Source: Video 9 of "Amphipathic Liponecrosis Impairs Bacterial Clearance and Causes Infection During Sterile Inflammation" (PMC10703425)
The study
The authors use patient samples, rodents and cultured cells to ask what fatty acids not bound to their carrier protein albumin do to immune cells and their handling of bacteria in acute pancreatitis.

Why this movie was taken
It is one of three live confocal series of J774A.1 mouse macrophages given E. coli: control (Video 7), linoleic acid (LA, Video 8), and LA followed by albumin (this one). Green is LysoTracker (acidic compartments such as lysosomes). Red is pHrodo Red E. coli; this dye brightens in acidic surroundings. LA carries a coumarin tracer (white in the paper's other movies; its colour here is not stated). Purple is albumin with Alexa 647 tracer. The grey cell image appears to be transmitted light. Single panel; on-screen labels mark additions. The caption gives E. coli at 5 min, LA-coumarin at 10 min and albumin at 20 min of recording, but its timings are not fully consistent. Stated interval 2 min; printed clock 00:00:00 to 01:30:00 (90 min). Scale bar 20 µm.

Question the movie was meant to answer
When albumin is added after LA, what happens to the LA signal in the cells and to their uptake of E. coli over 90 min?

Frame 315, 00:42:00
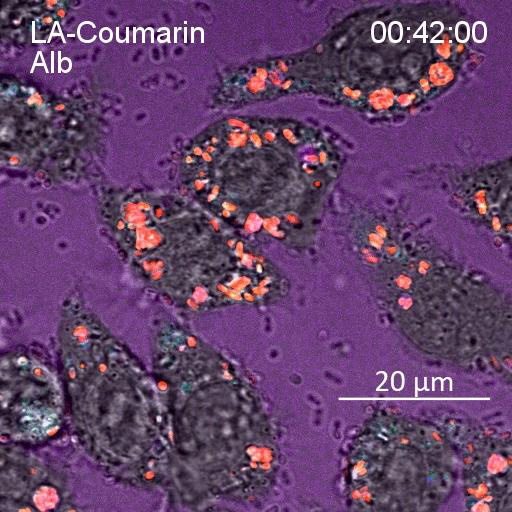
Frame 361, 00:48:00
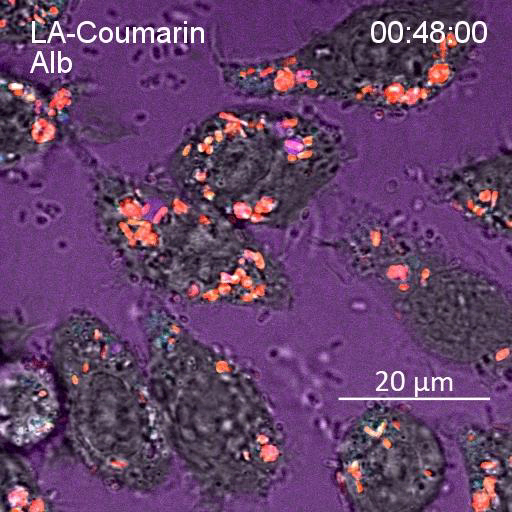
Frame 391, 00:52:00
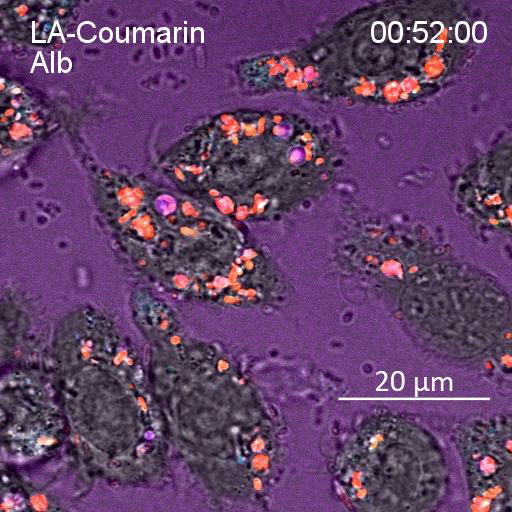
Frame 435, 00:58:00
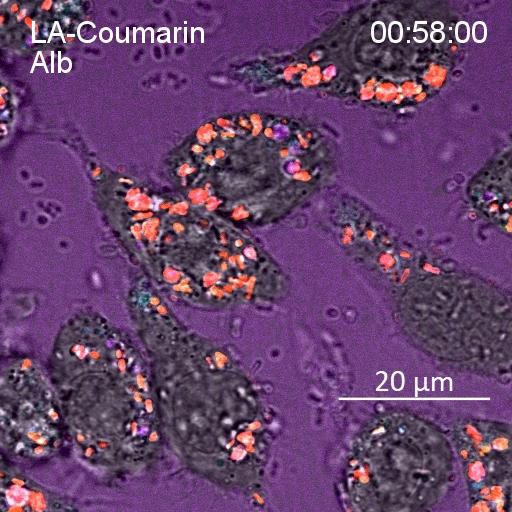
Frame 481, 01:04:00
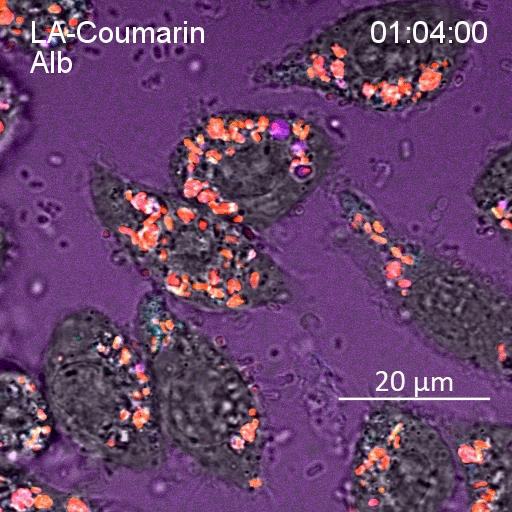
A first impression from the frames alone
One phagosome may compact and then become spacious again around its prey. Frames: an albumin-filled pocket shrinks and concentrates by 48 to 52 min, gains a bright border near 54 min, and from about 60 min a clear-bordered vacuole with a loose pHrodo-bright rod occupies about the same place and persists to at least 86 min. Position suggests one lineage, which the notes did not link. Inference: water and albumin leave first, then the lumen gains fluid or membrane while albumin signal falls. Re-swelling with undigested solute, or fusion with a fluid vesicle, would give a maintained spacious phagosome rather than steady shrinkage.

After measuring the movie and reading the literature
Bacteria-holding vacuole tightens; no later swelling is measured
In one macrophage, one albumin-filled vacuole holding bacteria tightens and later looks roomy, but its bright outline stays the same size while the bacterial and albumin signals inside step down, so swelling is not shown and a change of focus is still possible.

Three tests this claim needs cannot be run: a z-stack, a membrane marker, and drugs that block vacuole fluid transport. A fourth, whether the contents keep falling as digestion predicts, was run and came out against digestion. Everything below concerns 1 vacuole in 1 cell.

In the macrophage above the middle one, an albumin-filled pocket with E. coli rods appears at 34-36 min and can be followed in every distinct image to 90 min. No competing ring appears, so the first reader's link between early pocket and late rod-holding vacuole is probably right, within one optical plane.

The pocket tightens. Albumin diameter falls from 19-22 px at 36-40 min to 13-16.5 px at 48-56 min, and peak signal rises from about 70 to 105-124. The course is noisy because red rods overlap. Macropinosomes of macrophages are known to shrink and concentrate fluid marker in this way (PMC9203271).

The claimed second swelling is not found. From 52 to 58 min the bright rim has a mean radius of 10.19 px (4 images); from 60 to 90 min it is 10.03 +/- 0.28 px (16 images), and crops rescaled by 25% are correctly told apart. Earlier rims are hidden by bacteria and cannot be measured, and looser fits gave outliers.

What changes, between 56 and 60 min, is the contents. Red area falls from 149 to 79 px, red intensity by 32% and albumin by 35%, and the rim stands out more. The medium is steady and red pixels elsewhere in the cell keep their brightness, so bleaching or display gain does not explain it.

The cause is untested. If digestion continued, signals should fall further; from 60 to 90 min neither does (red rho 0.03, albumin rho -0.31), both rebound at 76-78 min, and they vary together (rho 0.51). That suits a small movement in depth or a turning rod. Against a pure focus effect, red area stays below its 52-56 min mean in 16 of 16 later images. I put a real content change inside a constant outline at about 50% and a depth or orientation change at about 37%.

The control and LA-only movies have no albumin tracer and cannot test the sequence. The source paper's text, Figure 3G-K and supplements give whole-cell signals only. What is left as new is one example of a known behaviour, with bacteria and albumin inside; spacious phagosomes made by fusion are known elsewhere (PMC5432432) but swelling is not shown here.

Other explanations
1) Local z-shift or turning of rod/vacuole at 56-60 min. For: red, albumin and rim contrast step together; red and albumin co-vary later (rho 0.51); they rebound at 76-78 min; peer rims come and go. Against: red area does not return to the 52-56 min mean (149 px) in 16 of 16 images (maximum 123); field sharpness flat at 9.8-10.5 over 52-62 min, though that cannot exclude movement of one vacuole. About 37%.
2) Real re-swelling by osmosis or fusion: predicts a growing rim; 10.19 then 10.03 px. An expansion before 52 min, hidden by red rods, is untested; albumin diameter does creep 12.3 to 16.5 px from f331 to f405, within shape noise. About 6%.
3) Two compartments: no competing ring seen, neighbour moves in step. About 5%.
4) Brief opening to the medium: near-wall albumin falls to about medium level (53 versus 62), but this process is stated to be starkly absent in J774 and no red off/on is seen. About 2%.

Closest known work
Nearest: PMC9203271 (opened by passages). Macrophage macropinosomes shrink to about 20% volume from 5 to 15 min while dextran signal rises about 50%. Same: shrinkage with concentration of a fluid marker. Differs: no bacterial cargo, no later phase. Left as new: only one example with bacteria and albumin inside, and a constant outline for about 38 min with a step in contents.
PMC5432432 (opened by passages): Rab20-driven fusion gives spacious M. tuberculosis phagosomes. Same: loose rod in roomy vacuole. Differs: enlargement, not measured here.
PMC9559593 (opened by passages): review of lysosome swelling and condensation; general mechanism of the first reader's idea.
PMC9163141 (opened by passages): phagolysosomes release soluble contents but keep particles; stated absent in J774.
PMC9630563 (not opened; abstract): ion channels in macropinosome resolution.

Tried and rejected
Progressive digestion: tested in a check and not supported (no trend 60-90 min, rebounds). My first draft preferred it; withdrawn. Looser ring fits locked to rod edges or neighbouring bacteria in some images; replaced by a check with size control. Medium albumin in a check came from a box that probably included cells; mask estimate is flat. The peer albumin comparison is weak: its automatic peak jumped to (308,112) at f421, possibly medium, so it is not used as proof. Peer rim radii range 6-11.5 px with wrong inner-edge fits, so no claim is made about peers. Ring search also hits text and clusters. f555 and f661 albumin sizes in a check are affected by a displaced patch and a touching neighbour. Splicing: images are held, none out of order was seen.

